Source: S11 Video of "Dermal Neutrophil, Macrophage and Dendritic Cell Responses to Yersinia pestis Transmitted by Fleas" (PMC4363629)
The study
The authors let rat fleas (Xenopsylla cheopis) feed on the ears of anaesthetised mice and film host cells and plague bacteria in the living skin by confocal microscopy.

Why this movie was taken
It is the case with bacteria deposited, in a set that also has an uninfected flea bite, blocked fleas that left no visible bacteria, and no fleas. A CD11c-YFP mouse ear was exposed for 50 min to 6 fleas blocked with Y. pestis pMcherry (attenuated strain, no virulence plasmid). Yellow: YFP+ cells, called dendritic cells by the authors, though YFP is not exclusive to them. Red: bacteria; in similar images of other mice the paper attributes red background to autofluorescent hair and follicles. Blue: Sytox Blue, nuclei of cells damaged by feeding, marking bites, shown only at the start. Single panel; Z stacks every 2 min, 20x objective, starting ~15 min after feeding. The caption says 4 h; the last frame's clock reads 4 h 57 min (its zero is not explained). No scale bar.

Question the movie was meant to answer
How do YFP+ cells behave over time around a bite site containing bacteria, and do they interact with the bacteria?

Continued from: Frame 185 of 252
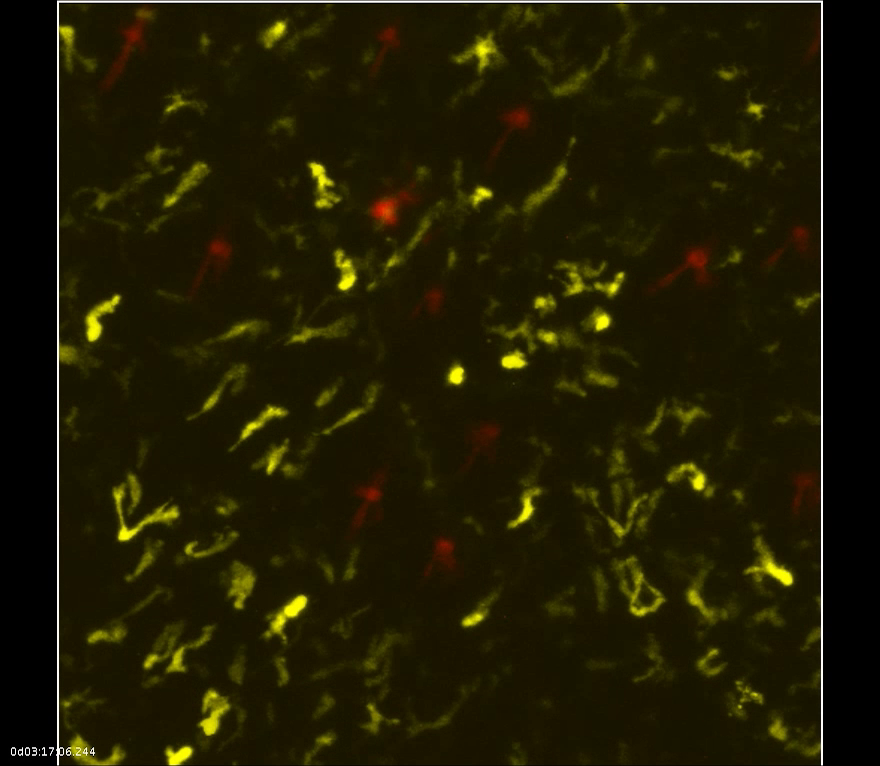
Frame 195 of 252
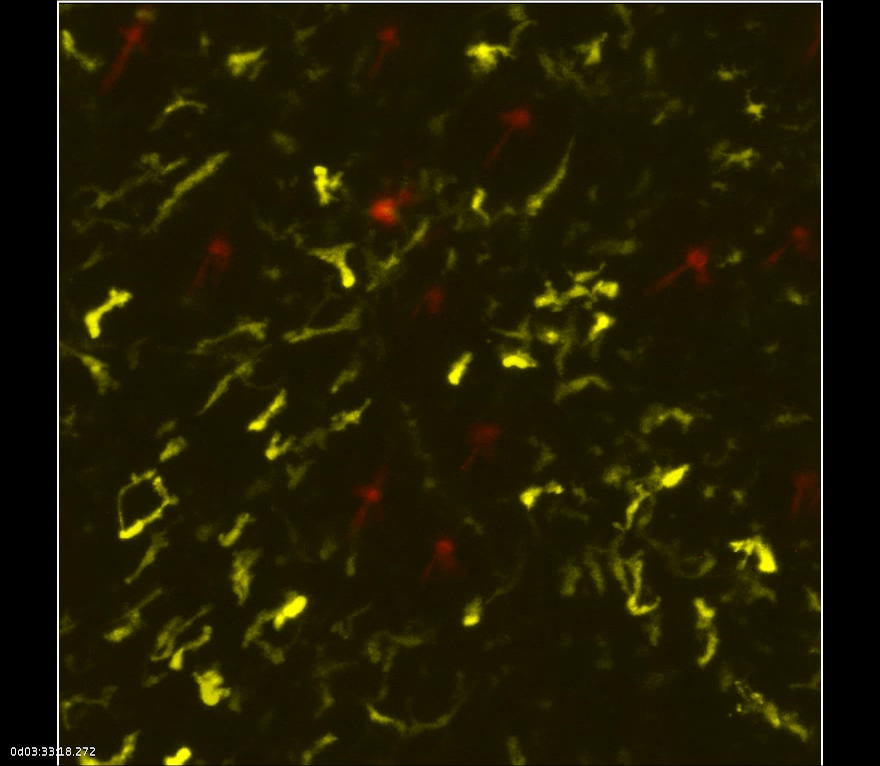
The YFP+ cells are still remodelling locally, and two shapes thought to trace fixed structures prove labile. The loop on the right breaks open on one side within about 8 minutes, leaving a hook whose base stays put. This weakens the vessel-outline idea and favours a thin cell, or overlapping cells, reshaping around an anchor. Far left, a forked cell's arms bend together into a ring over about 11 minutes, so rings can arise simply by processes meeting or overlapping.

The V-shaped cell folds into one strand while its bright arched neighbour straightens toward it. They appear to meet, then largely separate as the neighbour contracts into a spindle.

At the lower right margin, the beaded remains of the fragmented cell are reached by other YFP+ cells, which stretch up to them over about 16 minutes. Dying cells commonly attract phagocytes, so this could be debris being inspected, though chance overlap is possible.

Below the candidate bacterial mass, the bright cell forks, but away from the mass, and the long strand beside it breaks into pieces. Faint YFP+ signal still overlies the core of the mass, so an encounter may be continuing. The mass stays unmoved, without visible uptake.

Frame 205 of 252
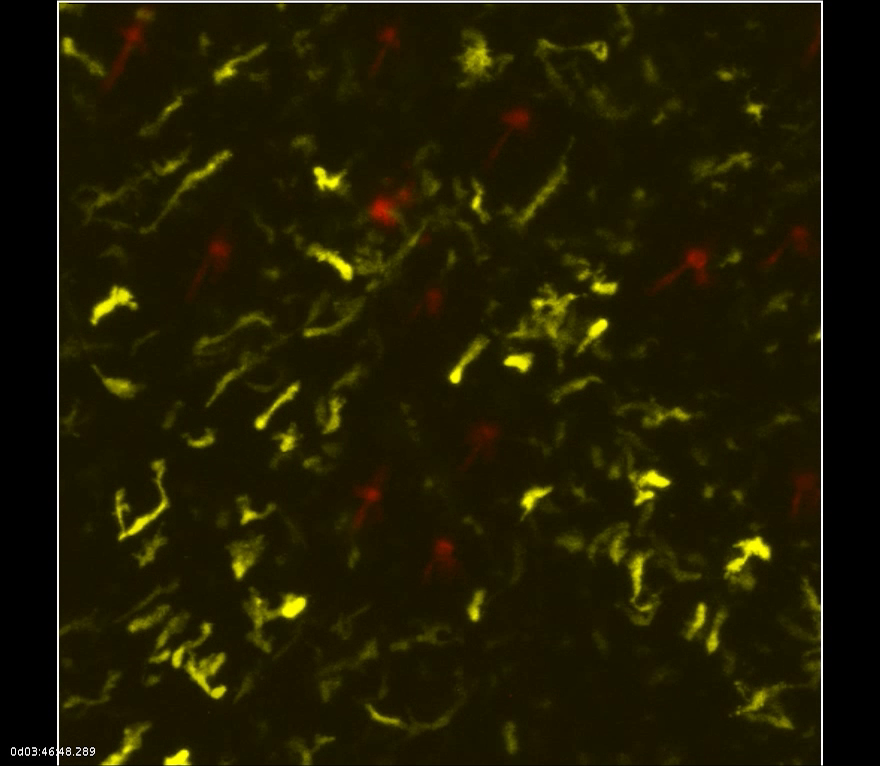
The YFP+ cells are still extending and retracting around fairly fixed positions, but in places they now crowd together. Right of the upper bite, several bright cells and dim strands knit into a tangle, and left of the lower bite parallel cells draw closer, while YFP+ signal over the whole field hardly changes. This is redistribution rather than an influx, and both groups lie beside the damaged zones, not on them.

The far-left ring opens within about 3 minutes and widens into a cup whose base stays in place, so the ring was two arms meeting rather than an outlined vessel. On the right, the folded strand shortens until it abuts its bright neighbour again. Below them, the hook's foot dims while its stem stays bright, probably because cytoplasm is withdrawing from the anchored end. Two central cells lengthen in parallel from knob-like lower ends, perhaps along shared collagen fibres. At the lower right margin, a YFP+ cell lies across the beaded remains.

The forked cell below the candidate bacterial mass folds into a rod without approaching it. The YFP+ signal over the mass's core thins into a faint arc, suggesting that the overlapping cell is spreading or leaving. The mass is unmoved, with no visible uptake.

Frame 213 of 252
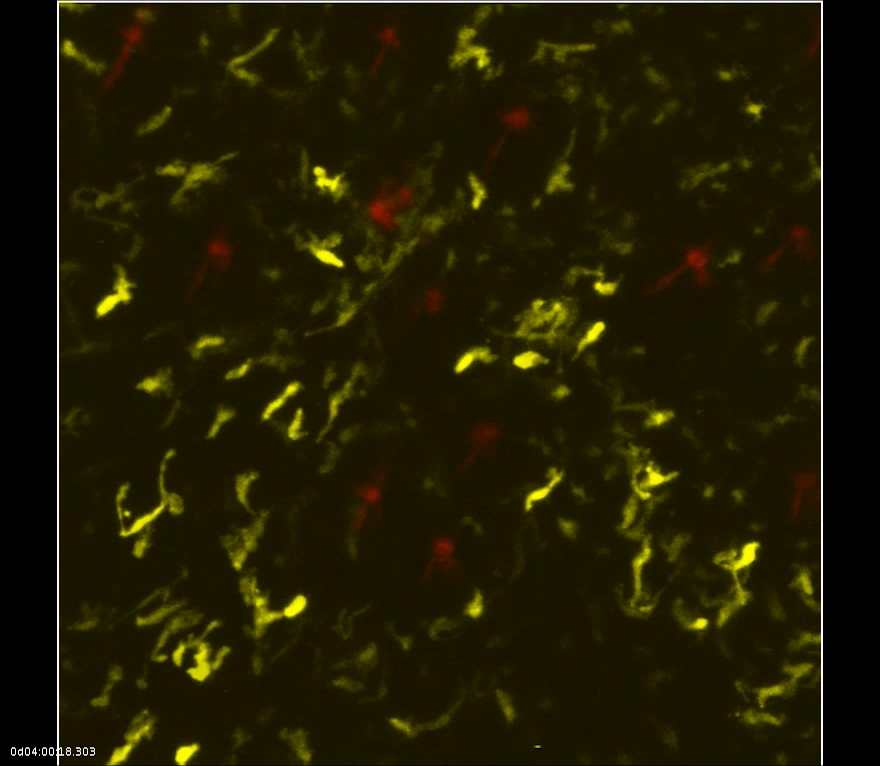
Several stretched YFP+ cells are now drawing in, so the elongated state, like compactness, looks temporary. The two central cells that had lengthened from knob-like ends shorten and lose those knobs within about 5 minutes. To the left of the bites, a long dim cell contracts steadily into a short body, while a rod to their right becomes a tailed wedge. Local actomyosin contraction probably pulls in the processes. This is not a coordinated retreat, because a small curved cell straightens and shifts about a body length, and the group left of the lower bite goes on thickening.

The far-left cup keeps its base but gains a knob where one arm joins, either a new protrusion or a neighbour overlapping it. The hook on the right briefly closes toward a loop, then reopens.

The candidate bacterial mass begins to change: it becomes lobed and its brightest part loses roughly a quarter of its signal or more in 13 minutes, while nearby follicles hold steady. Bleaching alone should have dimmed both. The YFP+ signal over its core has gone, but dim YFP+ material lies closer around its lower and right sides. No mCherry signal is seen inside it, so dispersal, clearance by unlabelled cells and a local depth change all remain possible.

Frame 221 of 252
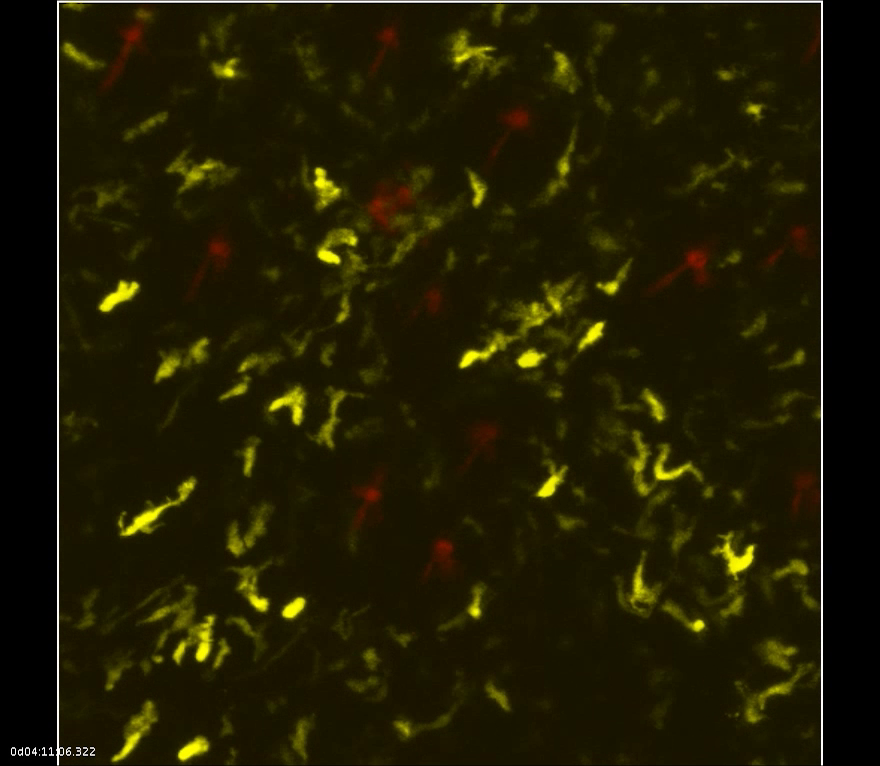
The YFP+ cells continue local remodelling, and the far-left cup now polarises. Over about 11 minutes its two arms are drawn in while the knob on one side lengthens into a single leading tip, leaving a straight spindle on the original base. This favours the knob being the cell's own protrusion rather than a neighbour, and probably reflects one actin-rich front outcompeting the others while contraction clears the rest.

Left of the lower bite, cells pack into a dense cluster of many parallel bodies, although the damaged zone beside it stays nearly empty. The dim cell that had lain against the bright compact cell there moves off, leaving that cell in place and unchanged in outline. On the right, the hook's stem shortens to a spike above its steady base.

The bright cell below the candidate bacterial mass forms a C, its upper arm partly toward the mass but not reaching it; a dim overlapping neighbour could contribute. Dim strands now rim the lower side of the mass. The mass grows dimmer and more diffuse while nearby follicles look stable. Dispersal, removal by unlabelled phagocytes or a local depth shift could explain this, but no mCherry signal is seen inside a departing cell, so uptake remains unshown.

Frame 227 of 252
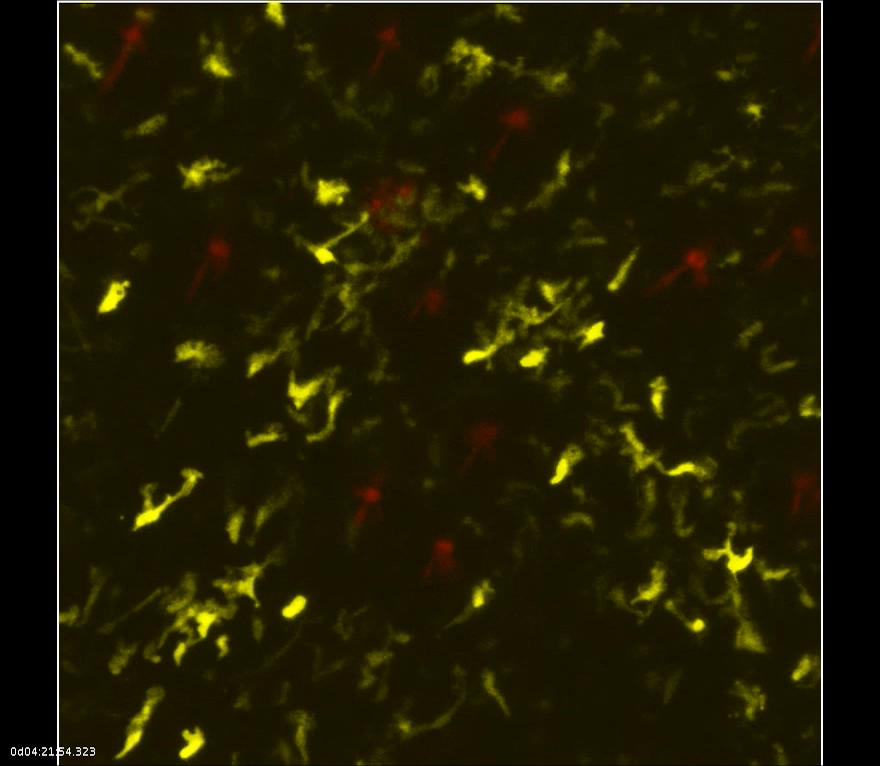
The bright YFP+ cell below the candidate bacterial mass now makes the most directed probe seen so far. Its C-shaped arm is lost within about 3 minutes; by 8 minutes a thin, straight process runs from the nearly fixed base toward the mass, and it ends at the mass's edge with a brighter tip. Dermal dendritic cells in other work extend processes toward parasites and then retract them (PMC2583051), so sampling is plausible here, though similar processes form far from the bites. The bright cell above broadens and shifts toward the mass too. Tip contact remains unproven in projection. The mass is fainter and patchier, but no mCherry signal appears inside either cell, so uptake is still unshown.

Gathering is now evident in several places rather than only here: two bright cells and dim strands rim the mass, a denser cluster has built left of the lower bite, and looser groups lie on either side of the upper bite. That spread argues against the mass being the only cue.

The far-left spindle's leading tip forks while its rear is drawn forward, so its single front was temporary. Left of the follicles, an inverted V becomes star-shaped, then cup-like against its neighbour.

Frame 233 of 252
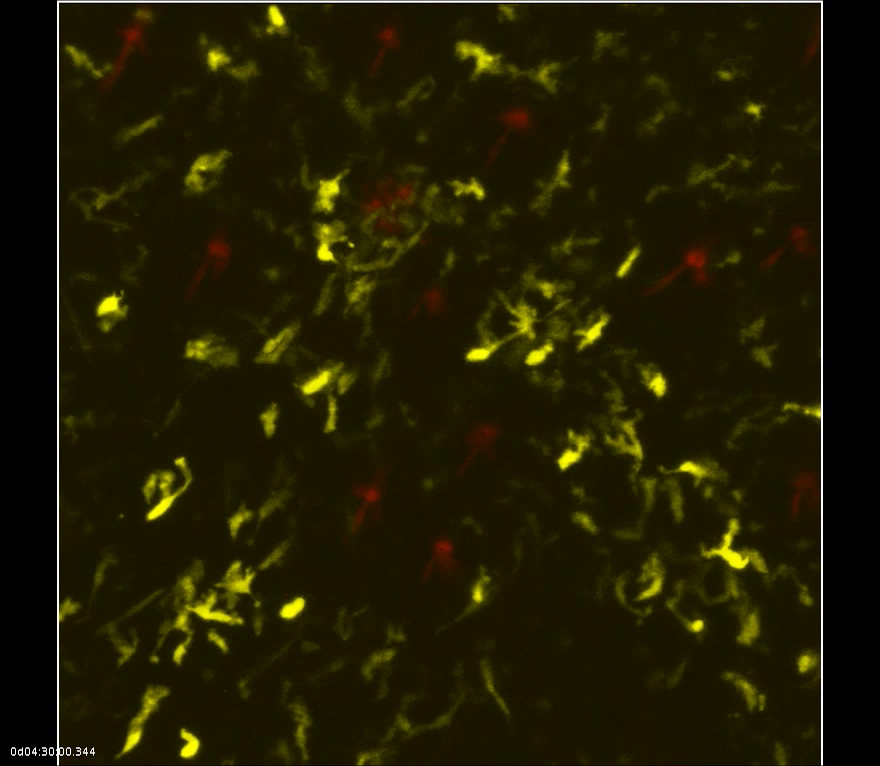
The YFP+ cell below the candidate bacterial mass has abandoned its probe. The straight process kinks and dims within about 3 minutes and by 5 is a short, curled, knob-tipped process, while the base stays put and new lobes grow upward toward the bright cell above. The two nearly meet by the end. Rapid withdrawal probably means the tip gained no lasting adhesion, and no mCherry signal was pulled back with it, so the probe did not visibly end in uptake.

Dim YFP+ strands now form a clearer arc around the lower and right sides of the mass, and faint YFP+ material lies among its remaining patches. This is gathering on a small scale, by cells that were already near, with projection leaving contact unproven. The mass stays patchy and in place.

Far left, the forked spindle grows a side branch that spreads and loops beside its shaft as the front thins and curls, so its polarity fails again. Left of the follicles, in a group that is slowly filling in below the upper bite, the cup-shaped cell condenses into a bar and its curved neighbour shortens. The dense cluster beside the lower bite holds together while its members keep reshaping.

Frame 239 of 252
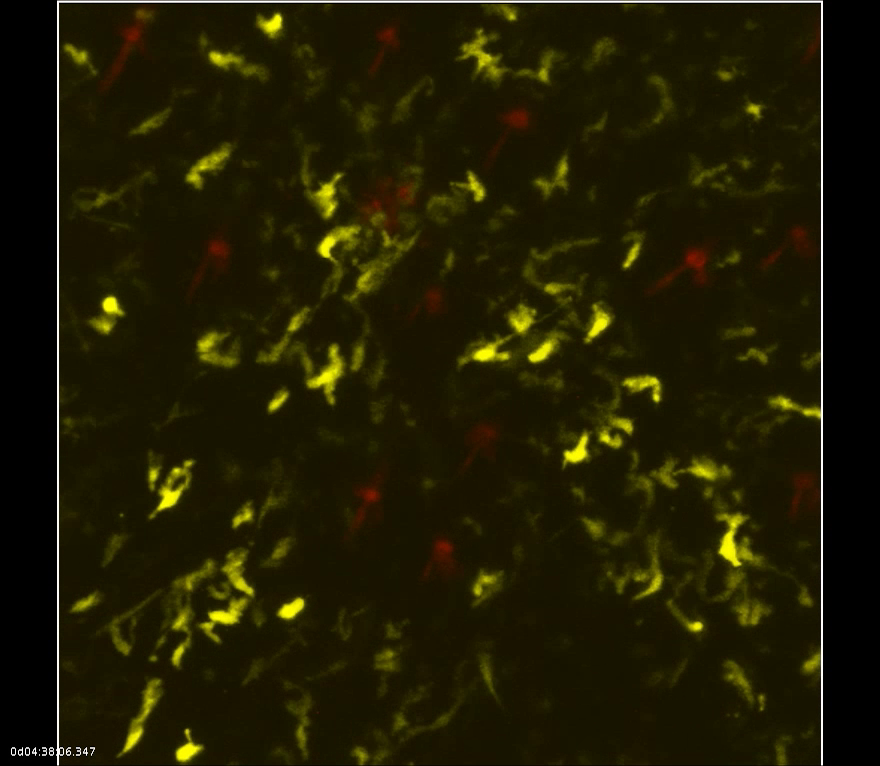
The YFP+ gathering at the candidate bacterial mass is tightening, even though its parts rearrange. Over about 8 minutes the long strand below the mass shortens and thickens into a body at its lower end, so part of the arc was probably a stretched cell that has now contracted. The bright cell below the mass shifts upward, about half a body length nearer, and swaps its knob-tipped process for a broad arch and a dim downward tail; the cell above becomes forked. On the right, dim material rounds up beside a brighter cell. More YFP+ signal now surrounds the mass than at any earlier time, but neither bright cell visibly carries mCherry signal, so uptake remains unshown.

Elsewhere, the far-left cell's side branch divides: its outer limb separates, while the inner one closes against the shaft as a narrow loop. The outer limb may be a second cell or joined by a bridge too thin to see. Left of the follicles, the bar-shaped cell becomes multi-armed as the stalk below it shortens, and neighbours keep joining that group. Right of the bites, a star-shaped cell loses its rays and becomes compact, another reversible probe.

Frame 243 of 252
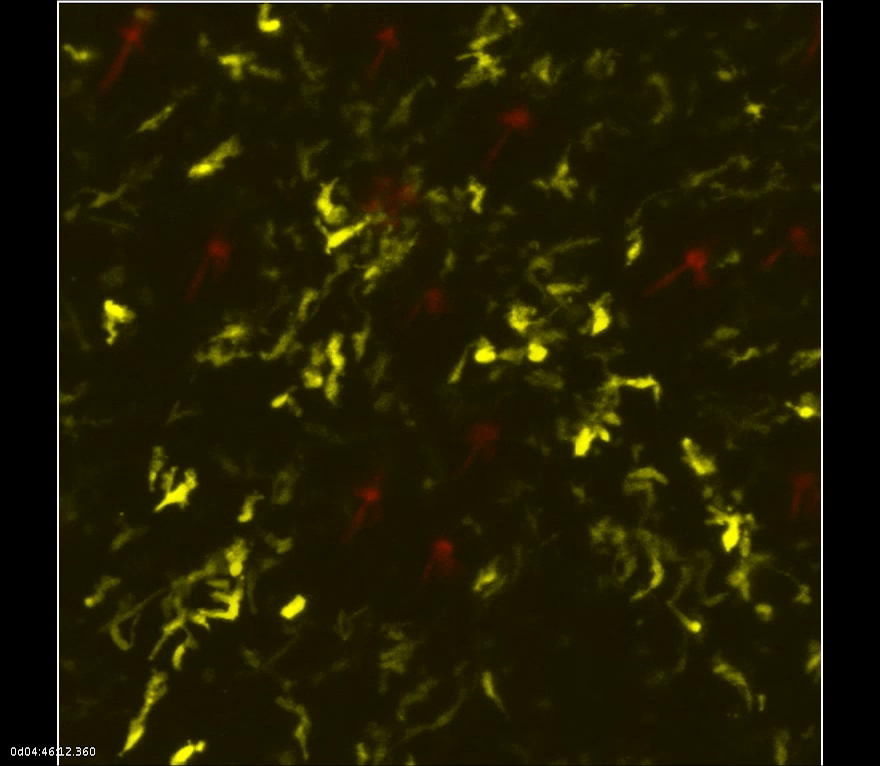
The bright YFP+ cell below the candidate bacterial mass probes toward it again, this time bringing its body along. Its arch thickens within 3 minutes and, over the next 5, straightens into a slanting process that ends near the mass's lower edge, while the body itself moves about half a body length closer. The cell above curves down until the two almost meet. A repeated approach with net advance strengthens the case for a local cue, though cells also gather in places without visible mCherry signal. The mass is dimmer and more diffuse, with no signal visible inside either cell, so uptake remains unshown. Dim material below it breaks into patches but does not disperse, and the gathering grows denser.

Right of the bites, two elongated cells round up, leaving a faint bridge between them. Farther right, a winged cell condenses into an oblique spindle and loses its link to a dim neighbour, while the bright cell below sprouts short spikes from a nearly fixed body. Contraction and protrusion in neighbours at once suggest each cell's cytoskeleton cycles independently. The far-left loop reopens into prongs as its cell shortens, so that closure was also transient.

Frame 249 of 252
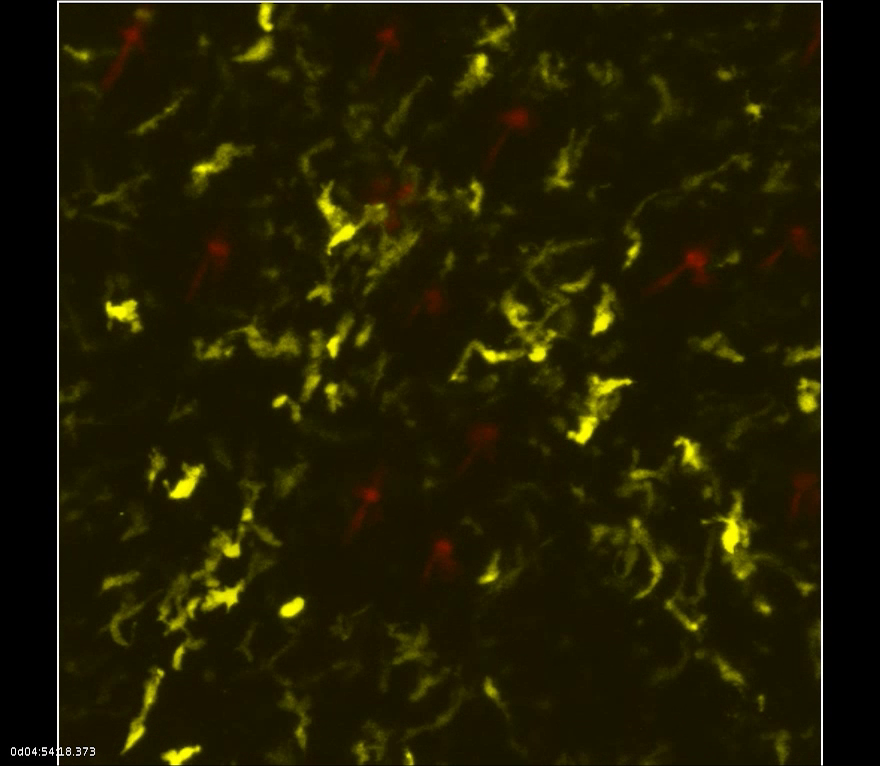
The bright YFP+ cell below the candidate bacterial mass keeps its probe out this time. Over 8 minutes its bright part thickens, while a dim, broadened tip, or an overlapping neighbour, remains at the mass's edge and begins to cover it. The cell above stretches down until the two appear joined, though projection cannot establish contact. With the dim strands below, they make a small cluster on the side of the mass nearest the two bright cells, denser than at any earlier time. The mass now appears as a few small patches, but neither cell visibly contains mCherry signal. Sustained probing and gathering fit a local cue; uptake remains unshown.

The mass is not the only focus. Groups on either side of the upper bite remain just as dense, while the cluster beside the lower bite begins to loosen and spread along its length. The damaged zone of the lower bite still holds few cells.

Elsewhere remodelling is equally brisk. Right of the bites, one recently rounded cell flattens toward a dim strand, so its rounding was brief. The oblique spindle turns upright and forks, while the spiky cell beneath swaps a curved process for an upright one from a fixed body. The far-left cell pulls in its prongs.

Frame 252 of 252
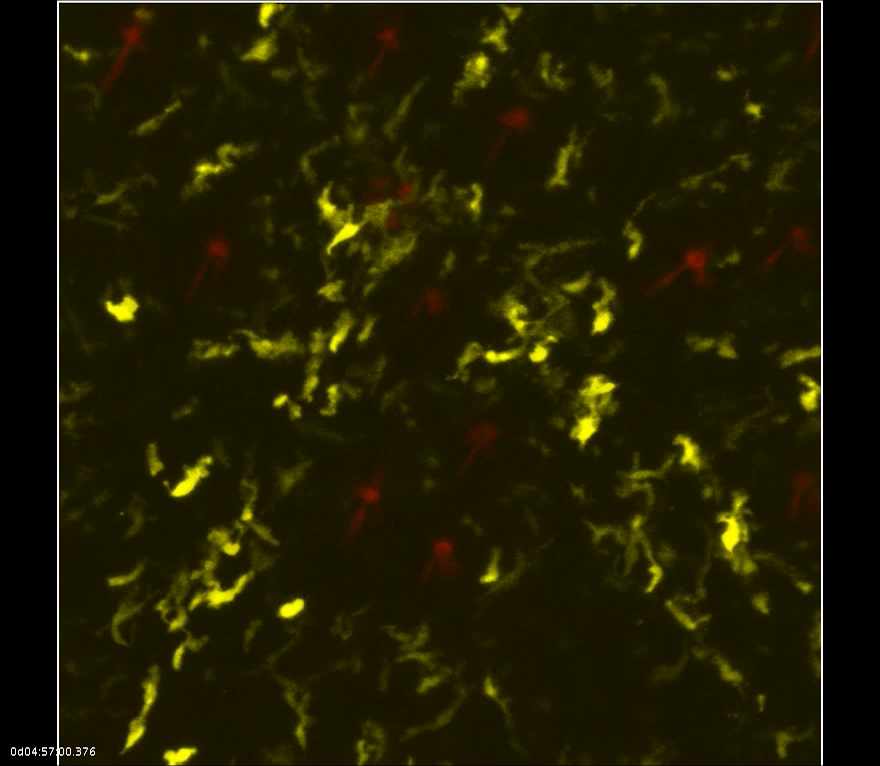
The YFP+ cells end the recording still remodelling briskly, but less evenly spread than they began. In this last step of under 3 minutes, the cell below the candidate bacterial mass keeps its place, and its dim tip, or an overlapping neighbour, spreads along the mass's lower edge. This is the longest-held probe here, but the remaining mCherry patches stay put and none lies visibly inside a cell, so contact is plausible and uptake unshown.

Elsewhere, a bright cell right of the bites retracts its pointed arm into a lumpy body, and two bright neighbours above it lose their bridge. The spiky cell farther right sheds its side spikes, while a compact cell on the left elongates. Contraction and extension remain unsynchronised.

Over nearly five hours, the bright cells above and below the mass have each come about two body lengths closer, and YFP+ signal around it has risen roughly threefold. Similar or denser groups stand beside both bites, so gathering is real but not confined to the mass. Its identity as bacteria is unproven, and one field cannot exclude recruitment elsewhere or later.

